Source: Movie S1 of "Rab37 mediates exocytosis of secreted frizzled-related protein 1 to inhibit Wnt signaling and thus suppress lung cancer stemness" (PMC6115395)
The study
Rab small GTPases regulate vesicle transport inside cells. The authors change the level or nucleotide state of Rab37 in human lung cancer cell lines and ask whether this affects SFRP1, an extracellular antagonist of Wnt, and stem-like properties of the cells.

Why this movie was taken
It is the empty-vector control of a set of four live-cell movies; the other three show cells expressing wild-type, constitutively active (Q89L) or dominant negative (T43N) Rab37. Here PC-14 lung cancer cells carrying the empty vector were transfected with GFP-tagged SFRP1 (green) 16–18 h before imaging. Single panel, total internal reflection fluorescence (TIRF) microscopy with a 100x objective, which shows only fluorescence within about 100–200 nm of the glass, at or close to the plasma membrane. One frame every 3 s for about 2 min; the printed clock is minutes:seconds. Scale bar 20 µm.

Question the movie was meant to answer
How does the GFP-SFRP1 signal near the plasma membrane behave over time in control cells?

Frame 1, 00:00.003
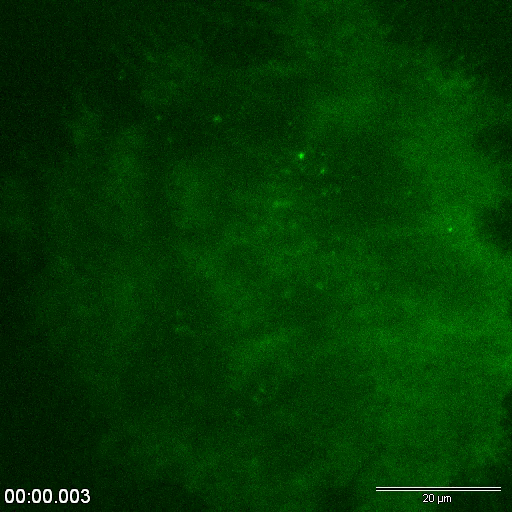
The PC-14 cell is presenting GFP-SFRP1 at its glass-facing surface in two forms: a faint, patchy haze across most of its footprint and a sparse set of puncta. A few puncta are bright and most are dim, scattered or loosely clustered under the cell's middle, with one lone bright spot near a margin. The puncta are probably single carriers or small clusters docked at or passing near the membrane. The haze, stronger toward that margin, could be SFRP1 in cortical ER, secreted protein held between cell and glass, or closer adhesion; one frame cannot separate these.

SFRP1 is a secretory protein. From other work, such proteins enter the ER, pass through the Golgi and leave in vesicles that travel to the plasma membrane, dock and fuse. Once outside, SFRP1 can bind Wnt and keep it from its Frizzled receptors. Rab GTPases in their GTP-bound form recruit the motors, tethers and fusion machinery that deliver such vesicles.

This control cell has only whatever Rab37 it makes itself, so it sets the baseline. A vesicle that fuses should flare and spread as its cargo escapes; one that is merely visiting should move sideways or fade without spreading. A static punctum cannot yet be called secretion.

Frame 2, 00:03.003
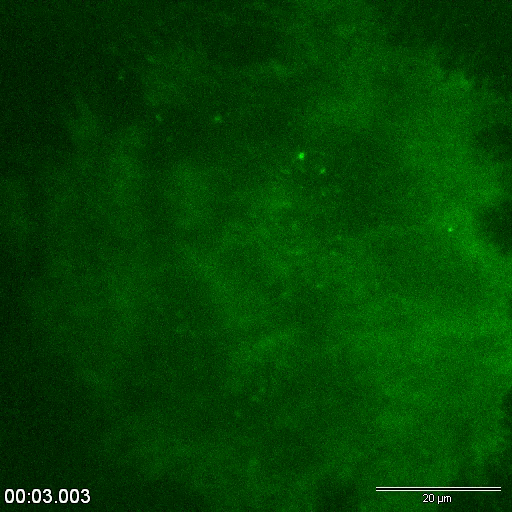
The cell is holding its brightest GFP-SFRP1 carriers in place. The brightest pair under its middle, the lone spot near the margin and several dimmer puncta stay where they were, with no flare or spread. In HeLa cells, kinesins move secretory vesicles along microtubules at about 1.2–1.7 µm/s (PMC7710357), so a carrier on a steady run would have moved several micrometres in these 3 s. These are therefore probably tethered, docked or caught in cortical actin, although SFRP1 stuck outside the cell would also stay still.

Some of the faintest spots and a small patch near the bright pair are weaker. Those carriers may have moved deeper, but they are close to the noise, and a quick fusion could fall between frames.

The haze looks slightly stronger, but it does so by about the same factor everywhere, while the brightest punctum blurs a little. That is what scaling each frame to its brightest punctum would give, so the stronger haze is not evidence of secretion.

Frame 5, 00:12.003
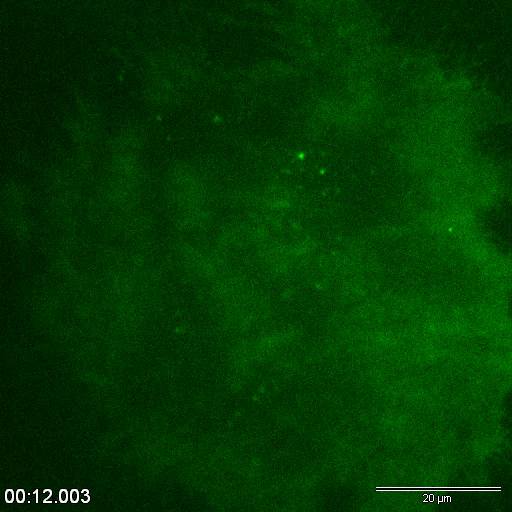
The control cell is still holding its main GFP-SFRP1 carriers at the membrane without visibly releasing them. The bright pair under its middle, the lone spot near the margin and several dimmer puncta have kept their places for 12 s with no lasting loss of signal. That strengthens the case for tethering, docking or trapping over transport, although SFRP1 stuck outside the cell still fits. Secretory carriers probably also spend time held at the cortex before fusing, so this pause does not show that secretion has failed.

Faint spots around the bright pair and in the small cluster farther away come and go, some at the same sites. The earlier idea that the weakened ones had moved deeper is therefore less likely than noise or small shifts in depth.

Some puncta, including the brightest, soften and sharpen at alternate frames, as a small focus oscillation would do. The apparent rise and fall of the haze follows this because the display seems scaled to the brightest punctum, so it should not be read as secreted cargo arriving or leaving.

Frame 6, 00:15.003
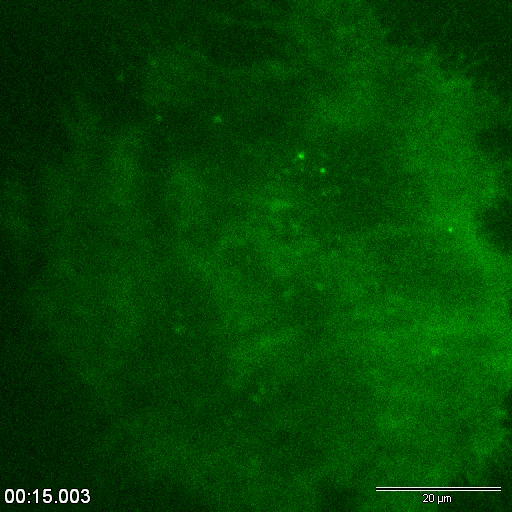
The cell may be bringing a GFP-SFRP1 carrier closer to its membrane. A soft punctum now sits in the haze some 20 µm inside the lone spot, on its far side from the bright pair, where only a faint trace lay about 1 µm away 3 s ago. If that trace was the same carrier, it moved at no more than about 0.3 µm/s and brightened roughly twofold, as a carrier rising in the TIRF layer would. A separate carrier rising into view fits nearly as well. Its blurred outline, about twice as wide as the lone spot, could mean that it lies deeper, is a larger compartment, or is starting to spread cargo after fusion; following frames should show whether it stays, moves on or disperses.

The bright pair, the lone spot and the dimmer puncta beyond the pair hold their places, so most visible carriers still look tethered or trapped. The haze looks stronger again only because the brightest punctum has softened and the display compensates.

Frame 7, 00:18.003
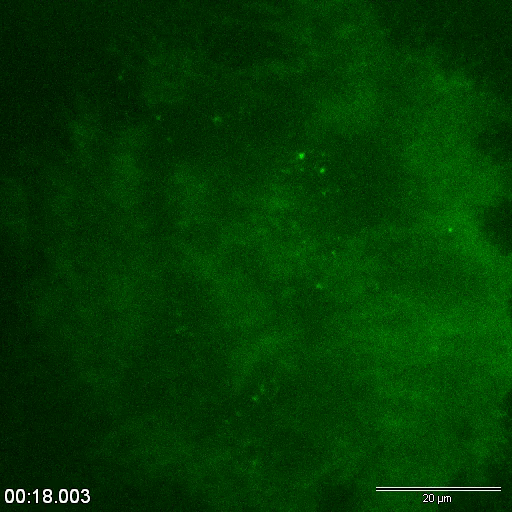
The cell's soft GFP-SFRP1 punctum inside the margin is dimmer after 3 s but still there, about 0.5 µm from its last position. Measured against its own surroundings it has lost about a third of its height, so much of its apparent loss comes from the whole frame being rendered darker as the brightest punctum sharpens. It did not run on along a track, and no halo or spreading cloud surrounds it. A carrier shifting slightly in depth explains this more simply than fusion.

Other puncta sharpen at the same moment: one below the cell's middle, a small row farther away, and a spot between that punctum and the bright pair that was faint before. They lie at old sites, so a change of focus or depth is likelier than simultaneous arrivals, and it may also have softened the marginal carrier.

The bright pair and the lone spot stay put, now for 18 s, so tethering or trapping still fits them best, and no clear secretion event has been seen.

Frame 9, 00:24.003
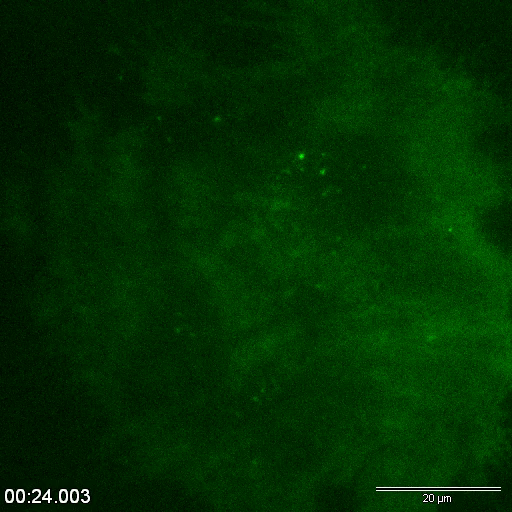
The control cell seems to be moving one GFP-SFRP1 carrier slowly along its membrane layer. The soft punctum inside the margin shifts about 1.9 µm in 6 s, roughly 0.3 µm/s, toward the lone spot, and brightens. This is too slow for a steady microtubule run but faster than the fixed carriers, which do not move. Drag through cortical actin, short motor runs, or a carrier climbing gradually toward the membrane would all fit.

The punctum below the middle that sharpened at 18 s has returned to its usual brightness, so this is not release; the distant row softened at 21 s and is sharper again at 24 s. My earlier use of a missing halo against fusion was too strong: soluble protein can diffuse away in under a second, between frames.

A faint new spot several micrometres from the bright pair, toward the margin, lasts two frames, possibly a visiting carrier. The haze looks weaker because the brightest punctum is sharp in this frame, so it gives no evidence of bleaching or secretion.

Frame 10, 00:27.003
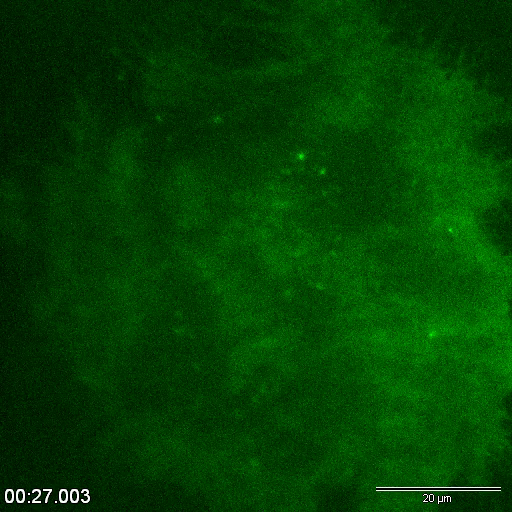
The control cell is probably bringing one GFP-SFRP1 carrier closer to its membrane while it creeps along. The soft punctum inside the margin is clearly brighter for a second step in a row, having more than doubled against its surroundings since 21 s, while shifting only about 0.5 µm. That is much slower than a steady motor run, so the carrier is more likely settling toward the membrane or being captured there. TIRF illumination falls off steeply with depth, so a small approach would brighten it. The opening of a fusion pore could also brighten GFP if the carrier is acidic, but no cloud spreads from the site, so release is not shown.

Another carrier may have gone. A small patch between the bright pair and the punctum below the middle, visible since the first frame and brightest at 21 s, is no longer distinct. Sinking, movement or fusion could each remove it.

Several other puncta soften, including the distant row, as expected from a focus shift. The bright pair and lone spot remain in place.

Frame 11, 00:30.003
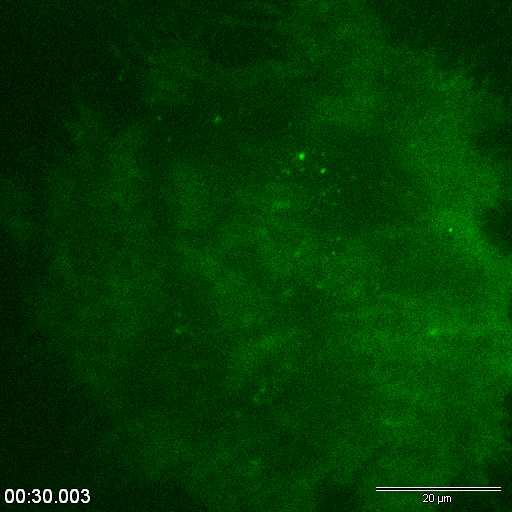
The control cell is still not showing clear GFP-SFRP1 release, and the carrier inside the margin continues its slow approach. Against its surroundings it is almost as bright as 3 s ago and only slightly broader, and it has moved about 0.4 µm farther in the same general direction, toward the lone spot. Its total signal has not fallen, so it has not emptied. At about 0.1–0.2 µm/s it behaves like a carrier pulled through or along the cortical actin rather than one running on a microtubule.

The bright pair, the lone spot and several fine puncta near the pair sharpen in the same 3 s. The fine puncta are probably existing carriers coming into focus rather than simultaneous arrivals. The patch that faded by 27 s has not come back although focus has improved, so that carrier may really have left or emptied.

The bright pair and lone spot have now kept their places for 30 s, which still fits tethering, trapping or SFRP1 held outside the cell.

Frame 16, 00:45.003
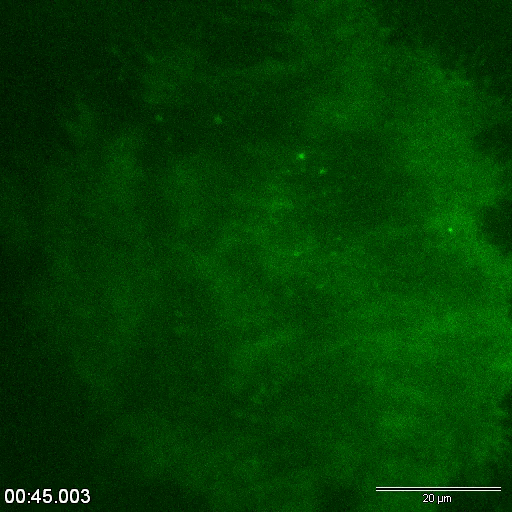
The control cell is moving a GFP-SFRP1 carrier toward its lone marginal spot. The soft punctum inside the margin peaks in brightness at 33 s and creeps about 1.3 µm by 39 s, roughly 0.15 µm/s. At 42 s it is gone from that site, but a spot less than half as bright stands about 2 µm away, and at 45 s a further 1 µm along. If these are one carrier, it has sped up to 0.3–0.7 µm/s while dimming. That would fit release from a cortical hold onto a track slightly deeper in the TIRF layer. Partial loss of cargo by fusion could also dim it, and no cloud separates the two, but complete emptying would not leave a moving spot.

A sharp punctum shows beside the distant cluster at 42 s only, while the cluster itself is crisp; it may be another carrier passing or coming into focus. The patch lost by 27 s has not returned.

The bright pair and lone spot remain in place at 45 s, still fitting long-lived tethering or SFRP1 held outside.

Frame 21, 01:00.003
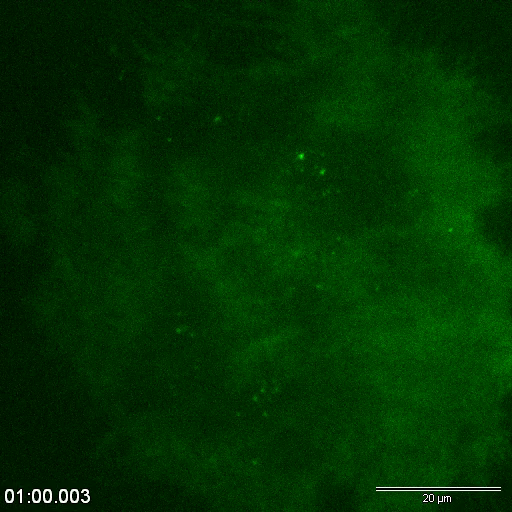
The control cell is carrying one GFP-SFRP1 carrier toward the lone spot while keeping most others at fixed sites, with no clear release through 60 s. The dim marginal carrier appears farther along the same curved path at 48, 51, 54 and 57 s, about 7 µm beyond its 39 s position. That averages 0.4 µm/s, slower than a steady kinesin run but sustained in one direction, so directed transport with pauses or drag explains it better than wandering. It is weakest at 54 and 60 s, probably from depth or focus.

The carrier below the middle and the distant cluster sharpen at 48, 54 and 60 s and soften at 51 and 57 s, returning to the same places each time. Fusion would not empty and refill several sites in step, so these are probably long-lived carriers, or SFRP1 held outside the cell, rising and falling in visibility with focus. The bright pair and lone spot also persist.

A fine punctum at the cluster's edge creeps outward by about 1.5 µm from 54 to 60 s, hinting at a second mobile carrier.

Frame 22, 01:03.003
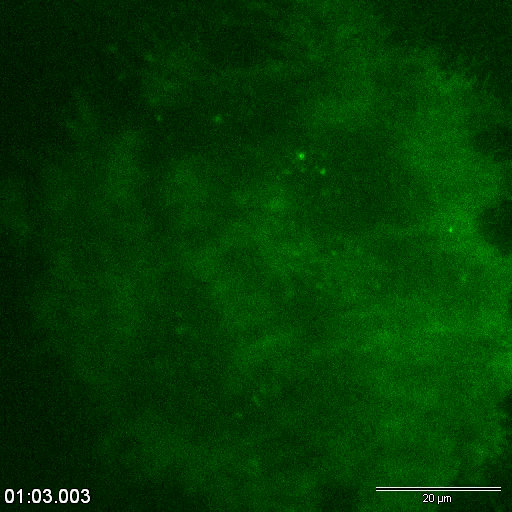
The control cell is still moving its marginal GFP-SFRP1 carrier toward the lone spot, again without clear release. The soft punctum is distinct once more, about 8 µm from the lone spot and about 2 µm beyond its 57 s position, on the line it was already following. It was very faint at 60 s, so it probably dipped in depth while travelling rather than leaving and being replaced, though a new arrival cannot be excluded.

The lone spot near the margin is compact at the same site, so its weakening at 60 s was not lasting cargo loss. The carrier below the middle and the distant cluster soften together, repeating the 51 and 57 s pattern, while fine projections along part of the margin look crisper. The focal plane has therefore probably shifted toward the thin, glass-hugging edge. Secretion would not dim separate sites together while sharpening the edge.

The bright pair stays in place beyond 60 s, so long-lived tethering, trapping or SFRP1 held outside the cell all remain possible.

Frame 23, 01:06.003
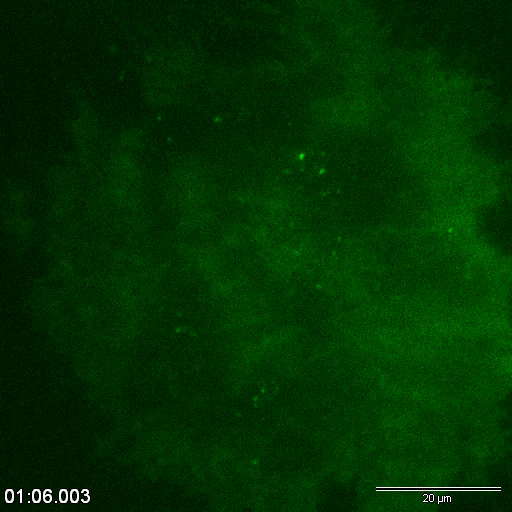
The control cell is again revealing carriers it already held near the membrane, with no clear GFP-SFRP1 release. The carrier below its middle and the distant cluster sharpen at their old sites, while the fine projections along the margin blur. This reverses the 63 s change, as expected if focus or depth has swung back; secretion could not refill separate sites together.

The soft punctum inside the margin is about a third dimmer against its surroundings but still present, and has moved on by nearly 1 µm with no surrounding cloud. It is therefore travelling at about 0.3 µm/s and slipping partly out of focus, not emptying.

Several fine puncta are also more distinct across the footprint. At least two sit where faint spots already lay, so most are probably resident carriers; one or two without a clear predecessor could be arrivals. The bright pair and the slightly dimmer lone spot keep their places.

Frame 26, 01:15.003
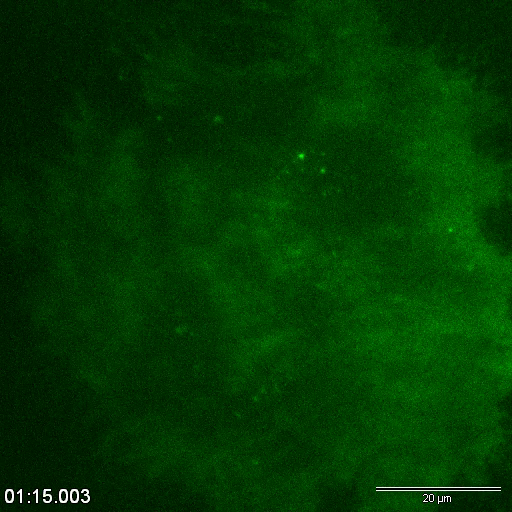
The control cell is still retaining most of its visible GFP-SFRP1 carriers rather than clearly releasing them. The bright pair and the lone spot hold their places through 75 s. Several fine puncta between them, seen clearly at 66 s, weaken at 69 s, return to the same sites at 72 s and fade again at 75 s. They are therefore probably resident carriers going in and out of focus.

The marginal carrier stays faint at 69 and 72 s, then is distinct again at 75 s about 7 µm from the lone spot. It has advanced only about 1.5 µm in 9 s, under 0.2 µm/s, so its transport toward the margin is slowing.

The fine punctum at the cluster's edge is bright at 72 s, close to its 60 s position, but missing at 75 s. A brief visit or fusion is possible, but the cluster softens too, so a focus change may be enough.

The carrier below the middle stays weak at 72 s as the cluster sharpens, then shows softly at 75 s. My earlier pattern of these sites changing together is therefore not strict; this carrier may also be shifting in depth.

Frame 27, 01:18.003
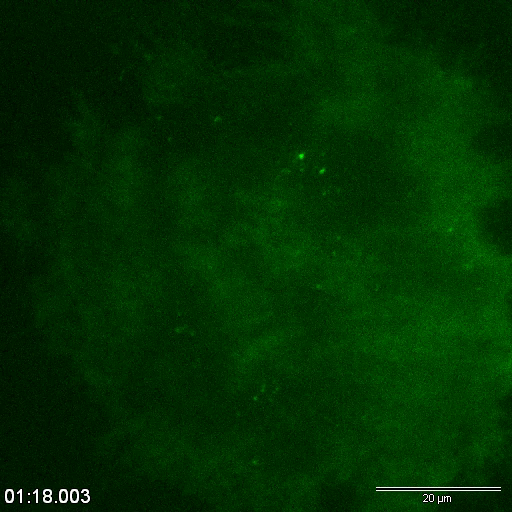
The control cell is still holding its GFP-SFRP1 carriers near the membrane, and again reveals resident ones without clear release. The distant cluster resolves into separate puncta and several fine puncta sharpen between the bright pair and the cell's far side. At least two of these, including the most distinct, sit on faint patches already present at 75 s, so a focus or depth swing explains them better than simultaneous arrivals. One or two others lack a clear predecessor and could be carriers newly entering the TIRF layer.

The marginal carrier remains visible and moves only about 0.5 µm, so it has slowed to under 0.2 µm/s as it nears the cell's edge, about 6.5 µm from the lone spot. It may be reaching the end of its track or being captured in cortical actin.

The bright pair stays in place. Its dimmer member looks brighter and slightly elongated, which could be a small wobble on a tether or an unresolved neighbour. The lone spot softens and dims at its fixed site with no cloud around it. It has recovered from such dips before, so this is not evidence of fusion.

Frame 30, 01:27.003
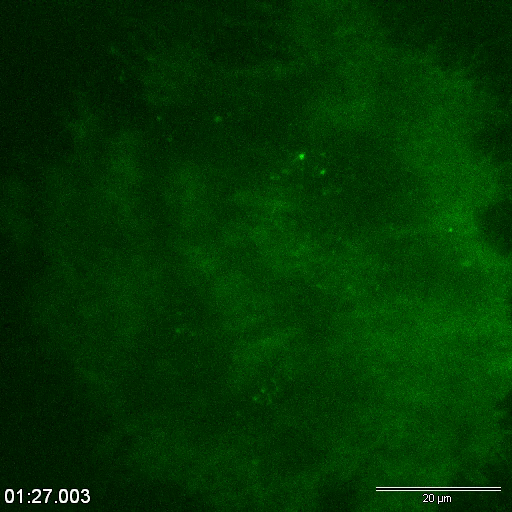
The control cell has brought its marginal GFP-SFRP1 carrier to a halt, with no clear release through 87 s. About 6 µm from the lone spot, the soft punctum brightens at 81 s, then weakens but stays within about 0.3 µm of one place. It had travelled about 15 µm in a net direction between 15 and 78 s, so arrest here suggests capture at the cortex or the end of a track. It has not emptied, because its signal remains at 84 and 87 s.

The lone spot is compact again from 81 s, so its 78 s dip was not cargo loss. The bright pair stays put, and its dimmer member is rounder again, so the elongation I noted does not establish movement.

A new faint carrier appears about 6 µm from the bright pair at 81 s and holds its place to 87 s, a possible arrival. Toward the cell's middle, one resident punctum softens at 87 s as another appears about 5 µm away. A motor could carry one vesicle that far in 3 s, but the remnant at the first site makes two carriers at least as likely.

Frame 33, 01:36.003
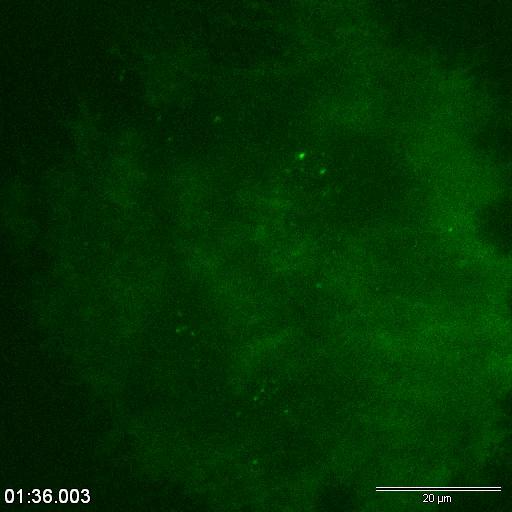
The control cell shows its best candidate for GFP-SFRP1 release so far. The faint carrier that had held its place near the bright pair since 81 s is replaced at 90 s by a compact punctum about 1.6 µm away and about three times as bright. At 93 s only a broad, dim patch about 1 µm away remains, with roughly the same total signal spread over a wider area, and by 96 s it is gone although other carriers are sharp. In other cells, carriers brighten sharply on docking before fusing (PMC7710357), so docking, fusion and slow spread of cargo would fit. One carrier moving and then sinking fits too, and a single event sampled every 3 s cannot decide.

A fine punctum at the edge of the distant cluster creeps outward by about 3 µm over 9 s, 0.3–0.4 µm/s on average, consistent with short motor-driven steps. It stays bright at 93 s while the cluster softens, so focus alone does not explain it.

The marginal carrier stays parked about 6 µm from the lone spot. The bright pair and lone spot also keep their places.

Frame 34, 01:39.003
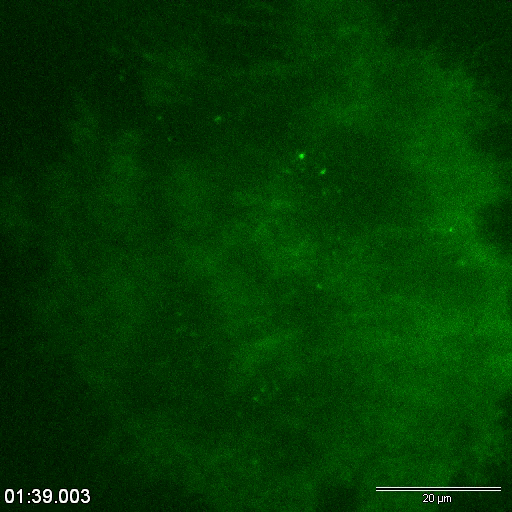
The control cell is still holding its main GFP-SFRP1 carriers near the membrane, with no new release. The soft punctum inside the margin looks clearer at the same site, about 5.7 µm from the lone spot, with no widening cloud. It was never fully lost in the previous frames, which fits a carrier now parked near the membrane and seen better at some focal depths.

The distant cluster dims and softens, and the fine punctum I described as creeping outward is no longer distinct. It could have sunk, moved or fused, but its neighbours fade with it, so this loss does not show release. The bright pair and several other puncta stay crisp, so the change is not uniform: carriers probably lie at different depths, or the membrane-to-glass gap varies across the cell. Nothing reappears at the site of the 90 s flare near the bright pair, so whatever was there has left the TIRF layer or dispersed.

The brighter member of the pair is round again, which supports blur at 96 s. Its dimmer partner stays slightly elongated, perhaps because it is two unresolved carriers.

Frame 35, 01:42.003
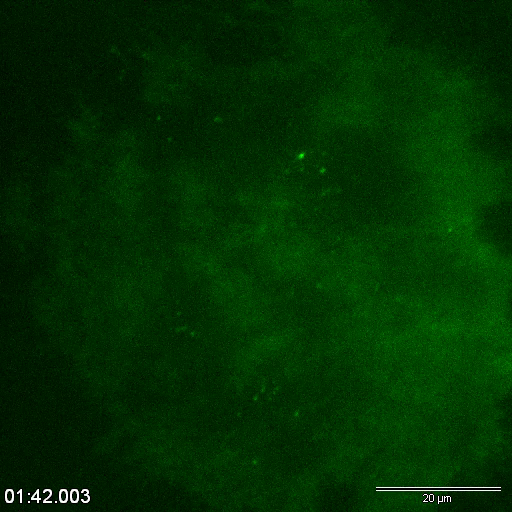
The control cell is again showing GFP-SFRP1 carriers it already held near the membrane, with no clear release. The distant cluster sharpens at its old sites, while the soft punctum inside the margin fades to a faint trace in place without a cloud, the focus-linked pattern seen before. The lone spot dims in place, as it has before without lasting loss.

The carrier below the middle is weak although the cluster sharpens, as at 72 s. It probably shifts in depth on its own; partial release is possible but not shown.

Just beyond the cluster, a compact punctum is now distinct. It lies about 1.7 µm from where the outward-creeping punctum was last clear at 96 s, so the same carrier could have reached it at about 0.3 µm/s and been missed in the softer frame between. Linking it instead to a faint spot seen 3 s earlier, about 2.6 µm away, would need nearly 0.9 µm/s.

The dimmer member of the bright pair is now round and its partner slightly stretched, which weakens my suggestion of two unresolved carriers.

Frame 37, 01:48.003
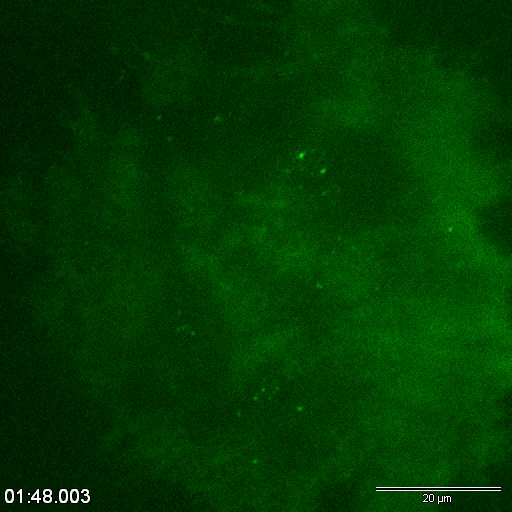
The control cell is shifting at least one GFP-SFRP1 carrier along its membrane while holding most others still, again without clear release. The punctum just beyond the distant cluster moves about 1.5 µm toward the cell's middle in 3 s, roughly 0.5 µm/s, then steps back about 0.6 µm, staying compact and ending brighter. The cluster's puncta, the bright pair and the lone spot keep their places, so this is not image drift. A short motor-driven step followed by recoil on a loose tether, or a switch between opposing motors, would fit, as would confined wandering.

The carrier below the middle reappears at its old site, possibly as two close spots, which makes the partial release I suggested at 102 s unlikely.

The marginal carrier remains as a faint soft spot at its parked site. Many other puncta stay crisp at the end, so carriers are not all moving through focus together; they probably lie at different depths, or the membrane-to-glass distance is uneven.

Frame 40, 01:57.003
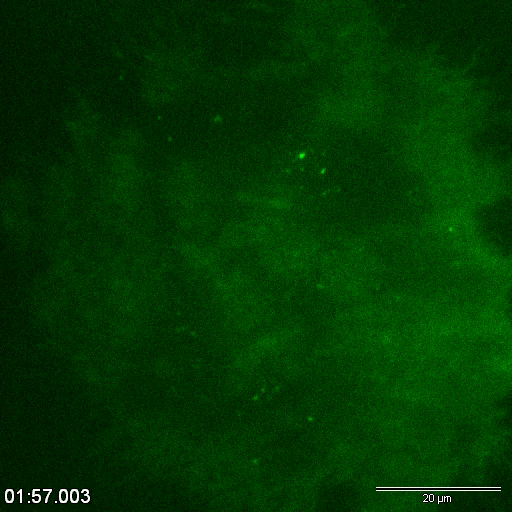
The control cell is carrying one GFP-SFRP1 carrier slowly along its membrane while holding most others in place, still without clear release. The mobile punctum beyond the distant cluster, still compact, moves about 1.2 µm, turns sharply and moves about another 1.3 µm, then slows to about 0.3 µm in the last 3 s. Each move takes it farther from the cluster, whose puncta stay put. If it is the punctum that left the cluster's edge after 54 s, it has gone about 9 µm outward in about a minute, a net 0.14 µm/s, so I favour stepwise transport over the recoil or confined wandering I considered at 108 s. The turn and the slow speed suggest short motor runs, switches between tracks or drag through cortical actin.

Two faint spots appear near the lone spot at 111 s and are gone by 114 s, too briefly to distinguish visiting carriers, fusion or noise. The marginal carrier stays parked, at varying brightness, about 5.6 µm from the lone spot. The bright pair and lone spot persist for nearly 2 min, fitting long-lived tethering or SFRP1 held outside.

